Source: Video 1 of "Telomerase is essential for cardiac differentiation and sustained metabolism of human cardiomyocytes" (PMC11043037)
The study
The authors use human induced pluripotent stem cells (hiPSCs) carrying a doxycycline-inducible CRISPRi system (dCas9-KRAB plus a guide RNA against the TERT promoter) to silence telomerase and vary telomere length. They then put the cells through a Wnt-modulation protocol for cardiomyocyte differentiation (CHIR99021, then IWP2) and compare the cultures.

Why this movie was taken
It is the long-telomere condition, from CRISPRi TERT hiPSCs without doxycycline, the control for cultures with shorter telomeres. It was recorded at day 12 of differentiation, before metabolic purification, so the culture may hold several cell types. It is brightfield, greyscale, single panel, without a fluorescent marker. The first and last frames show different fields; whether the stage was moved or the recording was cut is not stated. Frame interval, playback speed and scale are not given, and no clock or scale bar is visible in the frames supplied.

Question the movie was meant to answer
What does the control culture look like at day 12, and is there any movement in it, where, how much of the field does it involve, and with what pattern?

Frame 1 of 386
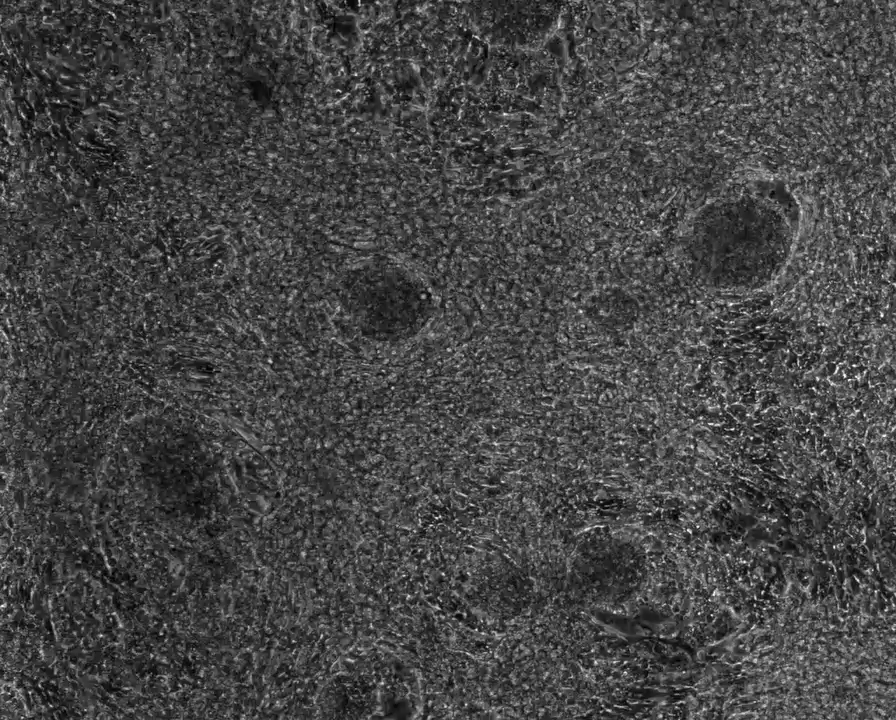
By day 12 these hiPSC derivatives have grown into a confluent, multicellular sheet. Small, tightly packed cells cover most of the field, interrupted by dense, rounded, probably multilayered mounds. Elongated cells wrap around several mounds and run in aligned streams between them, while looser patches show more distinct cell borders. Such alignment would fit cells pulling on or being packed around the mounds, but one frame cannot separate these causes.

In this type of protocol, CHIR99021 activates Wnt signalling to drive cells into mesoderm, and IWP2 then blocks Wnt secretion so that they can take a cardiac path. Cardiomyocytes made this way usually begin beating at around days 8 to 12: an action potential admits calcium, calcium release from the sarcoplasmic reticulum follows, sarcomeres shorten, and gap junctions pass the excitation to neighbours. Non-cardiac cells, such as fibroblast-like stroma, can be pulled along passively.

Without doxycycline, the CRISPRi system should leave TERT expressed and telomeres long, so this culture sets the reference for the shortened-telomere cultures. The sheet looks continuous, without widespread detachment or death. Brightfield contrast does not identify cardiomyocytes in this unpurified mixture, and a still frame cannot show beating; the coming frames must show whether tissue shortens and recoils repeatedly, and whether distant regions do so together.

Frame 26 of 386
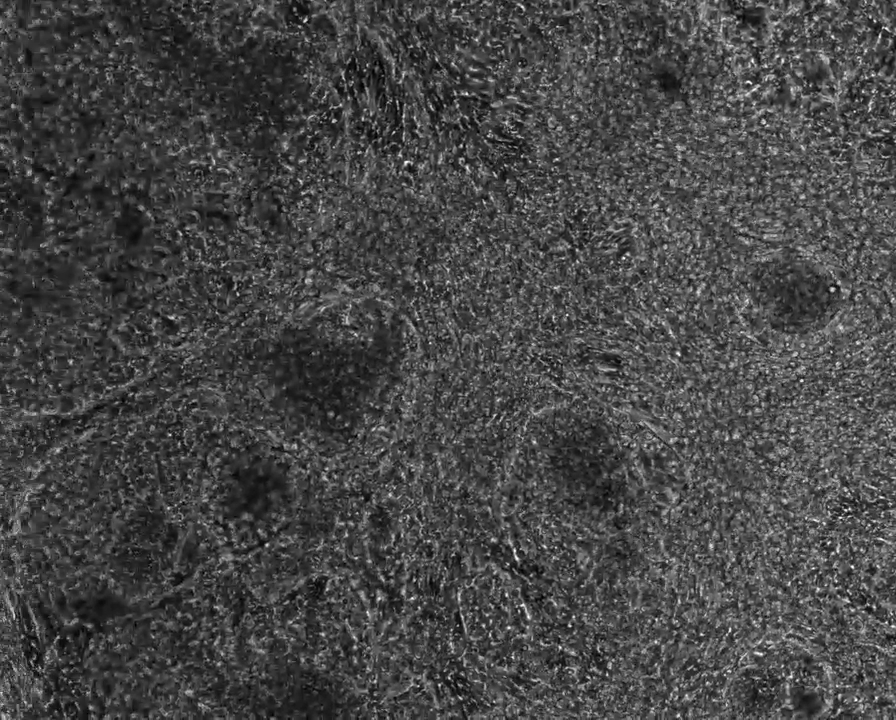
The sheet deforms once and springs back while the whole culture is being carried in one direction. The shared travel is almost certainly the stage being moved. On top of it, around frames 12 to 14, different parts of the tissue shift by different amounts and in different directions, and by frame 19 to 21 that distortion is undone. A stage cannot stretch one part against another, so this is probably one contraction and relaxation: a beat of cardiomyocytes somewhere in the sheet, pulling on their neighbours. One event cannot show a rhythm, and the travel hides where it starts.

The newly exposed culture is continuous with the first area but more thickly organised. Elongated cells gather into long bands or ridges, one leading toward a large mound, and several more dense mounds lie nearby. In cardiac differentiations, ridges like these often form where cells pile up and pull the layer into tension-bearing cords, and they can contain cardiomyocytes. Here that is a guess: stromal cells could make similar bands. The repeated mounds and swirls do suggest that this uneven architecture is widespread in the long-telomere control, rather than confined to the first field.

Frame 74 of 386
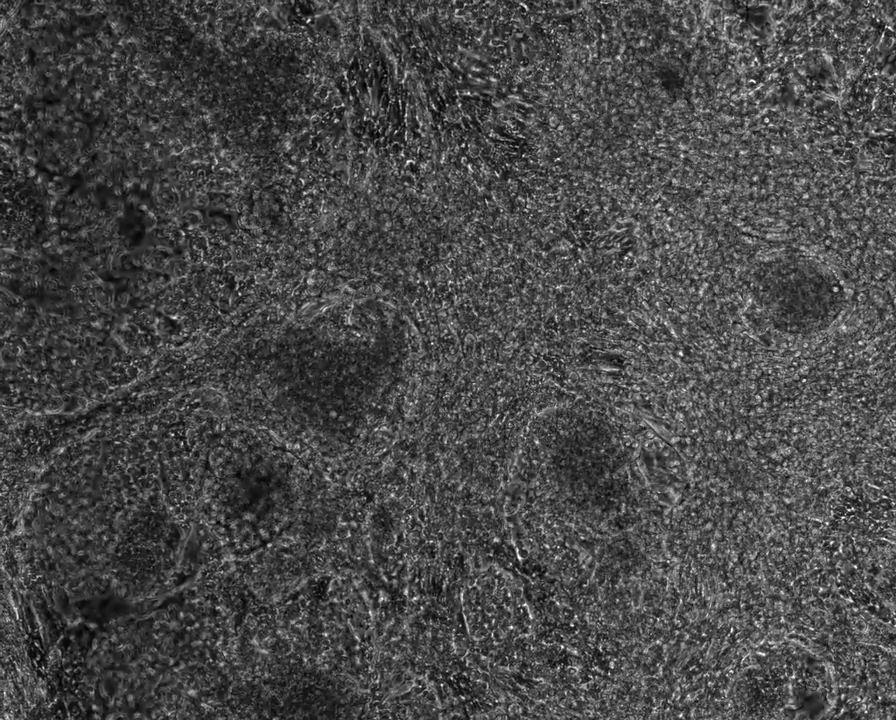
The long-telomere sheet beats. With the stage at rest, tissue across most of the field contracts and springs back twice, most displaced near frames 37 and 59, about 22 frames apart, and lies still in between. About five-sixths of the sheet is visibly displaced at each peak, by up to roughly 0.6% of the field width, and the second beat repeats the pattern of the first. This is what spontaneously active cardiomyocytes coupled to one another would do: each action potential admits calcium, sarcomeres shorten, and relaxation returns the tissue to its resting place.

The pull is uneven. The coarse streaked patch and the tissue around the large mound shorten by about 2–3%, while finely packed tissue near a separate small mound is stretched by up to about 5%, probably passively. The large mound and the cord leading to it are carried along moderately, and the looser patch beyond that cord hardly moves. That patch may lack contractile cells or be held by its matrix. The direction of pull changes within each beat, so not all parts contract at the same instant.

One small mound is ringed by rounded cells, probably a piled-up cluster. Cardiomyocytes are very likely present, but displacement alone does not show which structures contain them.

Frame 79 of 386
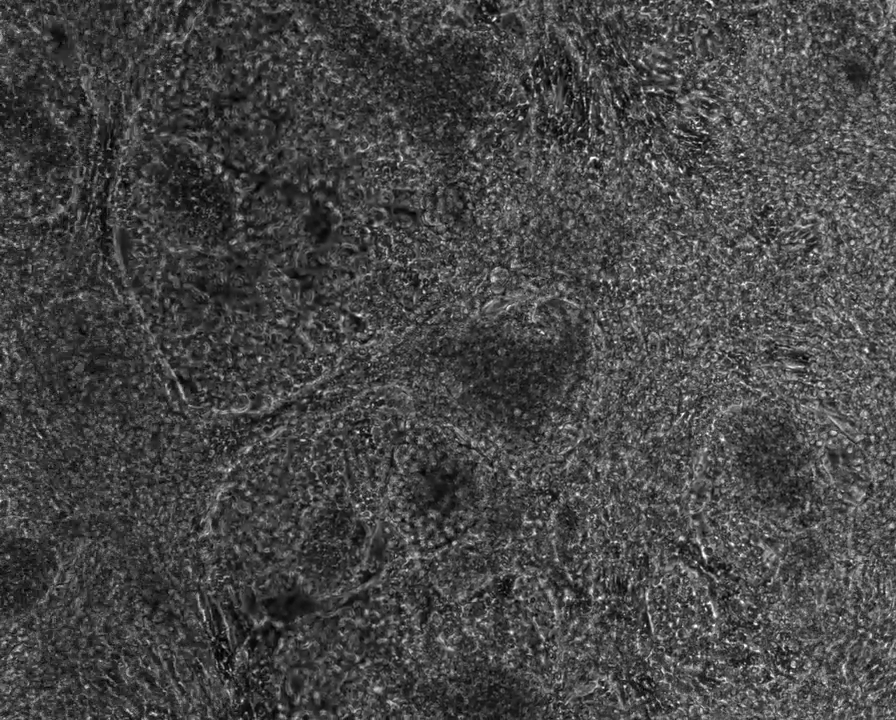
A third beat is starting as the culture is moved again. Most of the motion is shared, with the large mound, its smaller neighbours and the cords all carried in one direction by nearly the same distance, so the stage is being shifted. Between frames 77 and 79, however, finely packed tissue beyond the cords begins to move against its surroundings. This comes about 20 frames after the last contraction, where the rhythm would place the next one. Each picture is repeated for two or more frames, so the apparent steps and pauses are a recording effect and say nothing about the tissue.

The newly exposed tissue shows that the cord leading to the large mound is part of a branching network. It meets a second long cord of elongated cells at a sharp angle, and together they border a looser, patchy region, with finer, tightly packed cells on the far side. The cords may mark boundaries between populations with different adhesion, or lines where cells have pulled the layer together. Either is a guess, and neither shows whether the cords themselves contract.

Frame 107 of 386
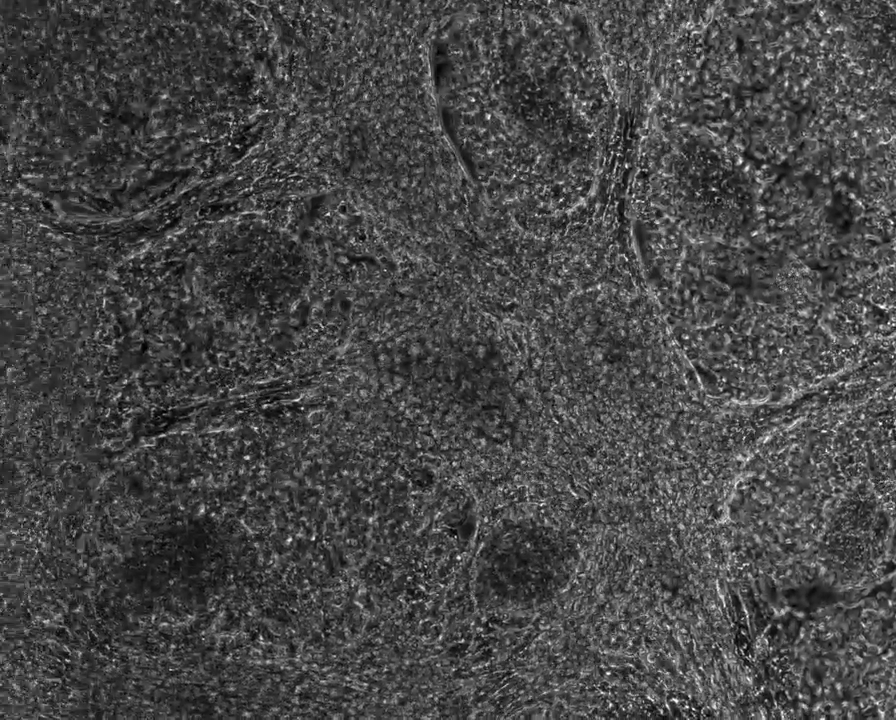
The long-telomere sheet completes one beat and makes another while the stage carries it sideways. Once the shared travel is set aside, local distortion is greatest near frames 81 and 103, again about 22 frames apart, and each time it largely recoils within a few frames. At the peak near 81, tissue beyond the cords and tissue past the large mound move in opposite senses; near 103 the cells beside the newly exposed cords and those below the long cord are pulled apart and then return. So the rhythm continues unchanged into a new part of the culture, which suggests that the beating tissue is extensive or is linked over this distance. In other hiPSC-derived cardiomyocyte sheets a spontaneous excitation spreads over the sheet and produces a synchronous movement (PMC7511828).

The newly exposed culture repeats a pattern: cords of elongated cells partly enclose looser areas, several with a dense mound inside. One mound lies between two roughly parallel cords, while others sit in finer tissue without such a border. Local proliferation and piling-up, with stromal-like cells aligning around the edges, could produce this; sorting of different cell types is another possibility. Either is a guess, and which of these structures hold the cardiomyocytes remains unresolved.

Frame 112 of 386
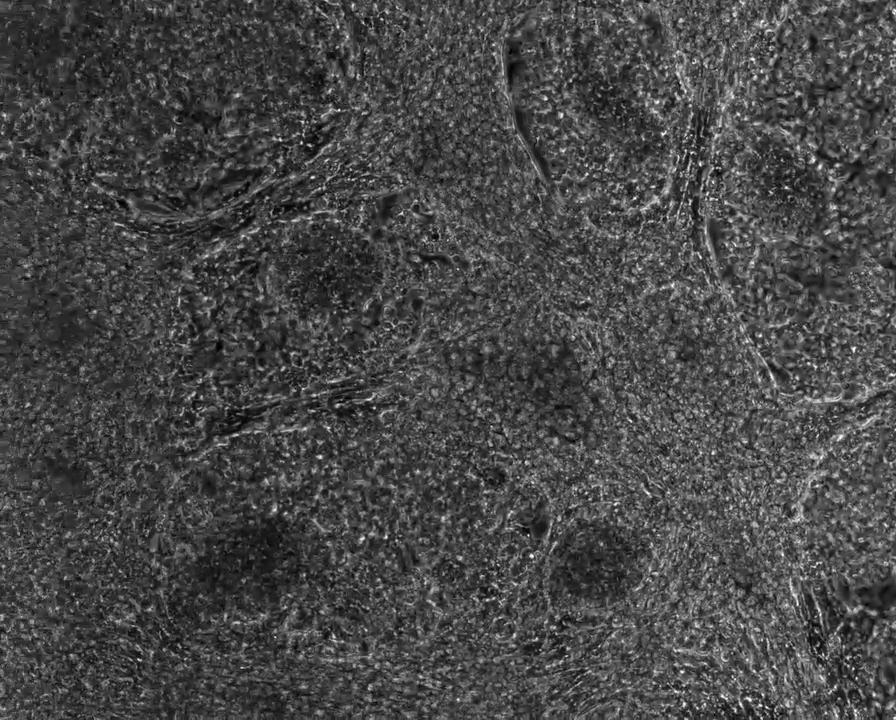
The long-telomere sheet is resting between beats. It is carried sideways by the stage, and mounds, both sets of cords and the loose tissue beside them all move by nearly the same distance, without the local distortion seen at each contraction. The last beat peaked near frame 103 and the rhythm has been about 22 frames, so a quiet stretch here is expected. The long cord and the mound beside it keep their separation and outline, so nothing pulls one toward the other in this phase. The tissue therefore relaxes fully rather than holding a lasting contraction.

The strip of culture newly exposed beyond the mounds is finely packed and continuous, without strong cords, and contains faint, darker patches with soft edges. These may be slight thickenings, perhaps mounds at an earlier stage of piling up, but that is a guess. They suggest that cords are not needed for cells to pile up, and say nothing about which cells are cardiac.

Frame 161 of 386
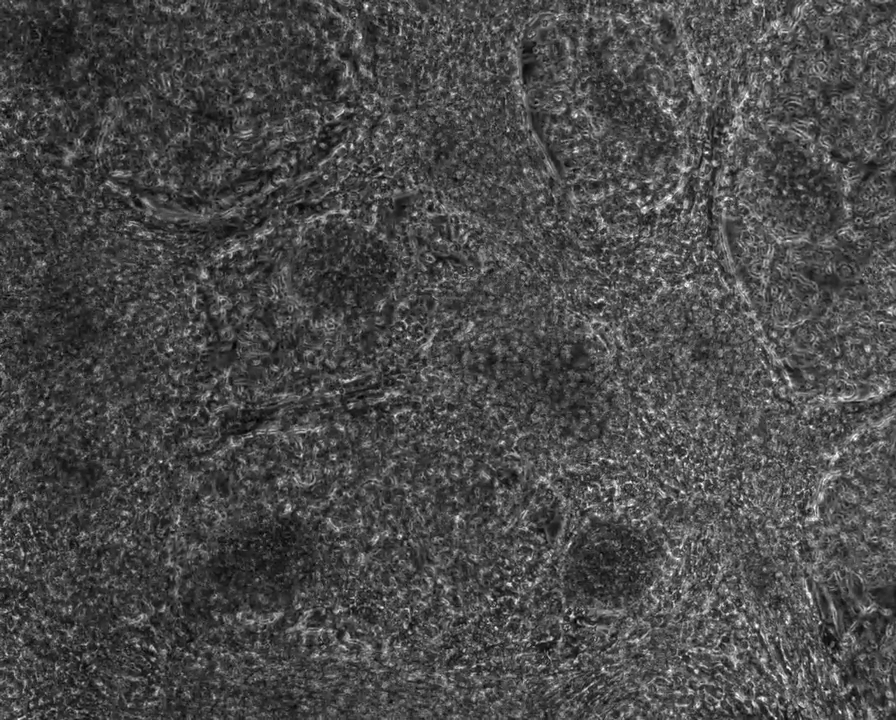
The long-telomere sheet beats twice more while the stage is still, most displaced near frames 124 and 145 to 149, and recoils after each. Two groups of tissue pull in different directions. Cells around the newly exposed cords move toward the finely packed strip, and tissue below the long cord moves away from it by up to about 0.8% of the field width. The tissue above the mound between the cords shortens by about 4%, while the fine tissue separating the two groups is stretched by about 5%. A tug of this kind suggests at least two contracting regions with more passive tissue between them, though stiffness differences could contribute. The mounds and cords ride along moderately; the loose area on the far side of the long cord hardly moves, so that cord may mark a border between beating and quiet tissue.

Cells in the looser areas also gain ring-like outlines and the cords lose some internal strands, but this develops gradually across the whole field, so it is most likely a change of focus and not cells rounding up. The strands of the cord beside the loose area fade while two dense mounds keep granular interiors, which fits a sheet with relief and multilayered mounds. Which of these contain cardiomyocytes is still not shown.

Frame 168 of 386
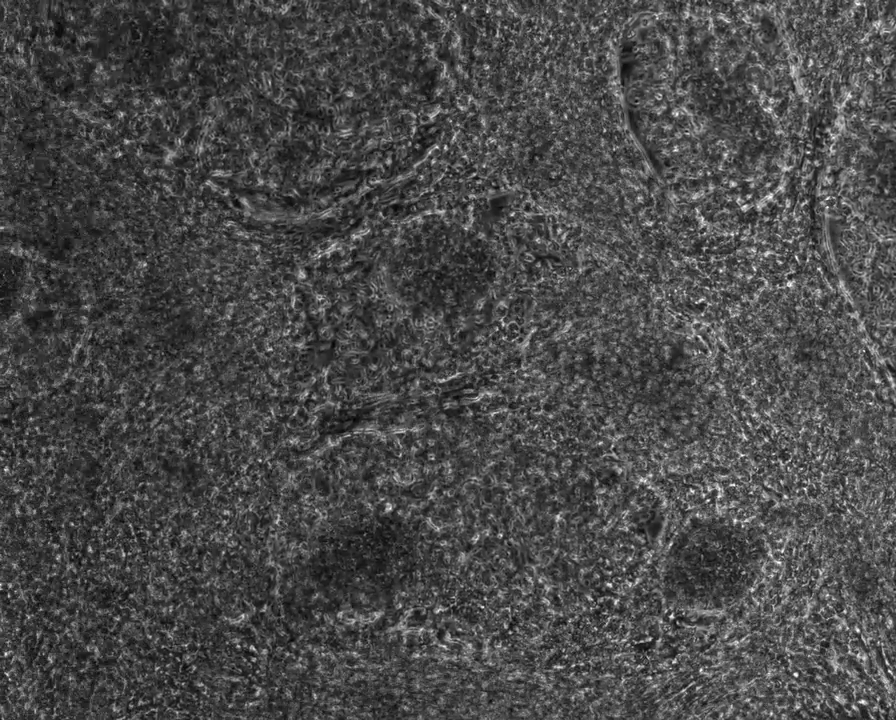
Another contraction arrives at the end of this interval, while the stage is moving. The culture first rests, then drifts and is carried much further in the same direction. In that last movement the mounds and cords do not all keep pace: cells around the parallel cords and tissue on the far side are displaced locally in different directions, as in the two previous beats here. The timing, about 22 frames after the last one, agrees with a steady rhythm, so the same cells are probably firing again and moving the focus or stage does not disturb them.

Beyond the finely packed strip, cells form another looser patch with a curved rim and a dark core, probably a mound, only partly in view. The fine tissue therefore seems to separate such units, and the mound-in-a-loose-patch arrangement recurs across the culture. Local piling-up from scattered starting points could produce that repetition, but this is a guess, and it does not show which mounds, if any, are cardiac.

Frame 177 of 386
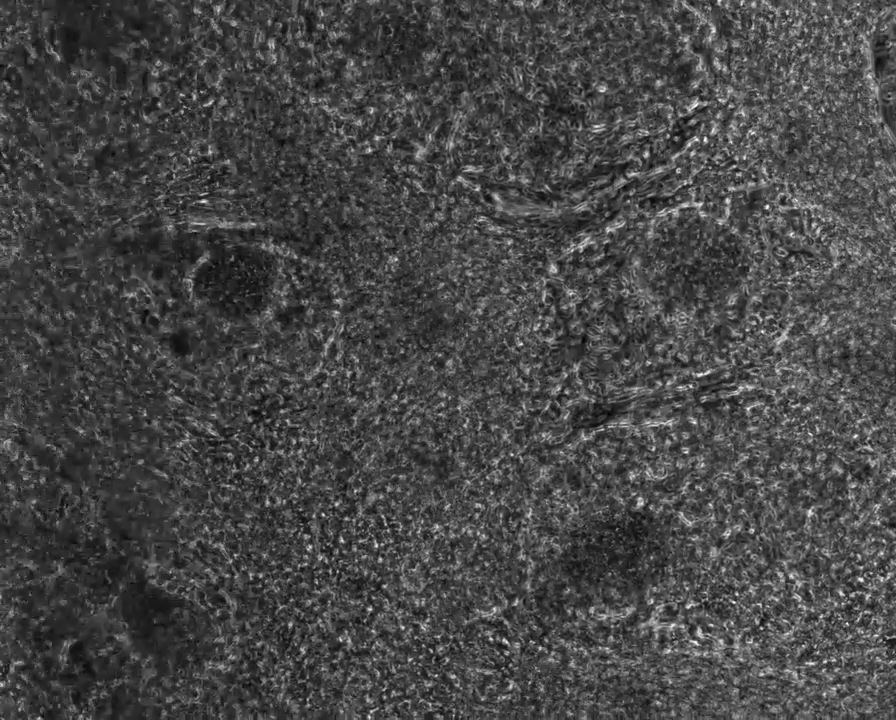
The long-telomere sheet relaxes from the contraction that had just begun. Between frames 168 and 172 cells around the parallel cords and the fine tissue beside them swing back relative to their neighbours; from then to frame 177 all parts travel together, carried by the stage, with little local distortion. The tissue has thus returned to its resting shape within a few frames, as relaxing cardiomyocytes would let it do when calcium is cleared from the cytosol.

The partly visible unit suspected earlier now proves to be a compact, dark-cored mound inside a curved rim of cells, with a short bundle of elongated cells along one side. Growth and piling-up at the centre could push neighbouring cells into line, or contractile cells could gather the mound from outside; a still arrangement cannot separate these guesses.

Farther out, the culture becomes darker and less sharply defined, with smooth, dense patches. This zone travels with the tissue, so it is not simply fixed uneven lighting; cells there may be thicker or lie at another height. Whether they take part in the beat is not yet visible.

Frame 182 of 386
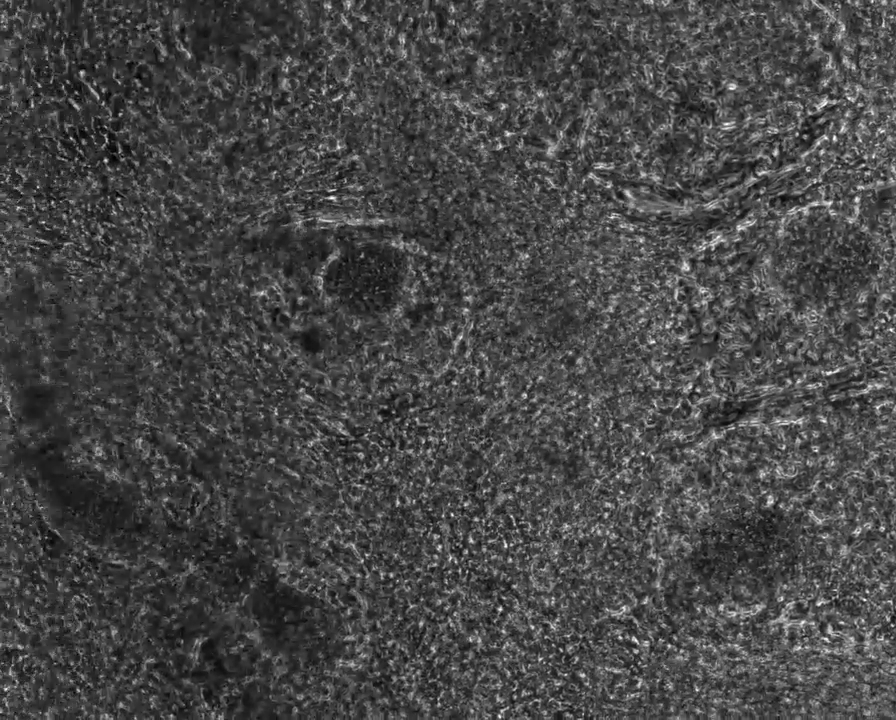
The long-telomere sheet is in the quiet part of its cycle. The stage carries it on in the same direction, and the compact mound in its curved rim, the mounds farther back and the cords between them all travel almost the same distance, without the local pulling seen during a contraction. The last beat relaxed at about frame 172, so the next is not yet due.

The smooth, dense patches now prove to be parts of a long, curved, broken band, wider and less fibrous than the earlier cords. Cells may have piled up along a line here, or neighbouring mounds may have merged; both are guesses, and neither makes the band cardiac. Farther along, a patch of cells stands out with coarser, stronger contrast, possibly from different height or packing. Correcting the last note, much of that zone's softness lessens as it moves inward, so only the persistent dark patches still suggest thickening.

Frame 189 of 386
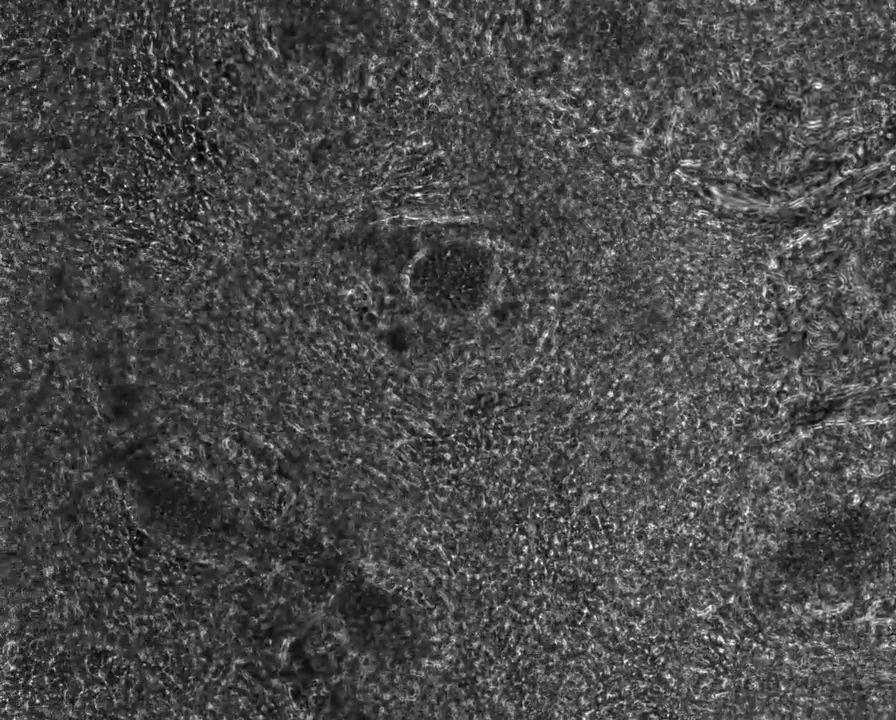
The long-telomere sheet is still between beats. The compact mound, the cords behind it, the broken band and the coarse-contrast patch all travel almost the same distance, carried by the stage, and keep their spacing and outline. Any local motion stays close to the level of the other quiet intervals. About 20 frames have now passed since the last contraction began, so another should be near if the rhythm holds.

The broken band is now seen with finely packed cells on both sides, and resolves into a small round mass, an elongated one and a broader one, joined by paler tissue. That somewhat favours neighbouring mounds lined up or partly fused over one continuous ridge, though this remains a guess. The adjoining strip now exposed carries no strong cords or mounds, so piling-up is patchy here, and the frames do not show which of these cells are cardiomyocytes.

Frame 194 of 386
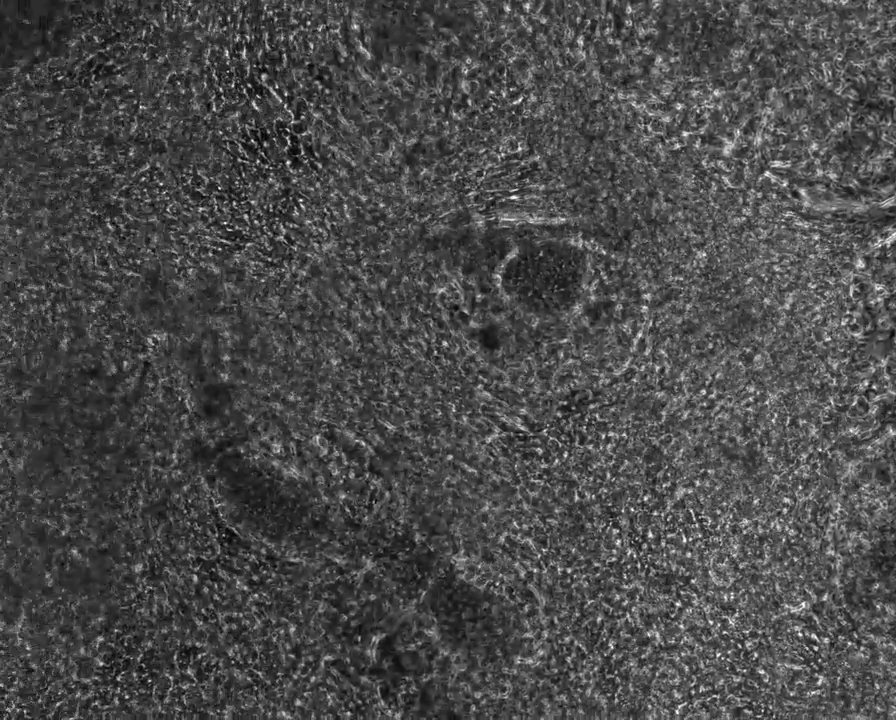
The long-telomere sheet gives a strong beat. Between frames 189 and 191 the coarse-contrast patch and the tissue around it are pulled toward the compact mound, while tissue on the mound's other side moves differently; by frame 194 much of the distortion has begun to undo. The stage is carrying the culture at the same time, but it cannot move one part against another. The beat comes about 22 frames after the previous one, so the rhythm seen among the cords also holds in this region. The coarse-contrast patch is therefore part of, or firmly attached to, contracting tissue, and the compact mound lies where the pull fades.

Beside the compact mound, the short bundle of elongated cells is accompanied by thinner strands that splay out on the side away from the mound. Cells could be aligning along tension focused near the mound, which repeated pulling of this kind would supply, or simply packing around it; both are guesses. The newly exposed edge is mostly finely packed, with a smooth, dark patch only partly in view. That patch may be another thickening, but the edge has looked falsely soft before.

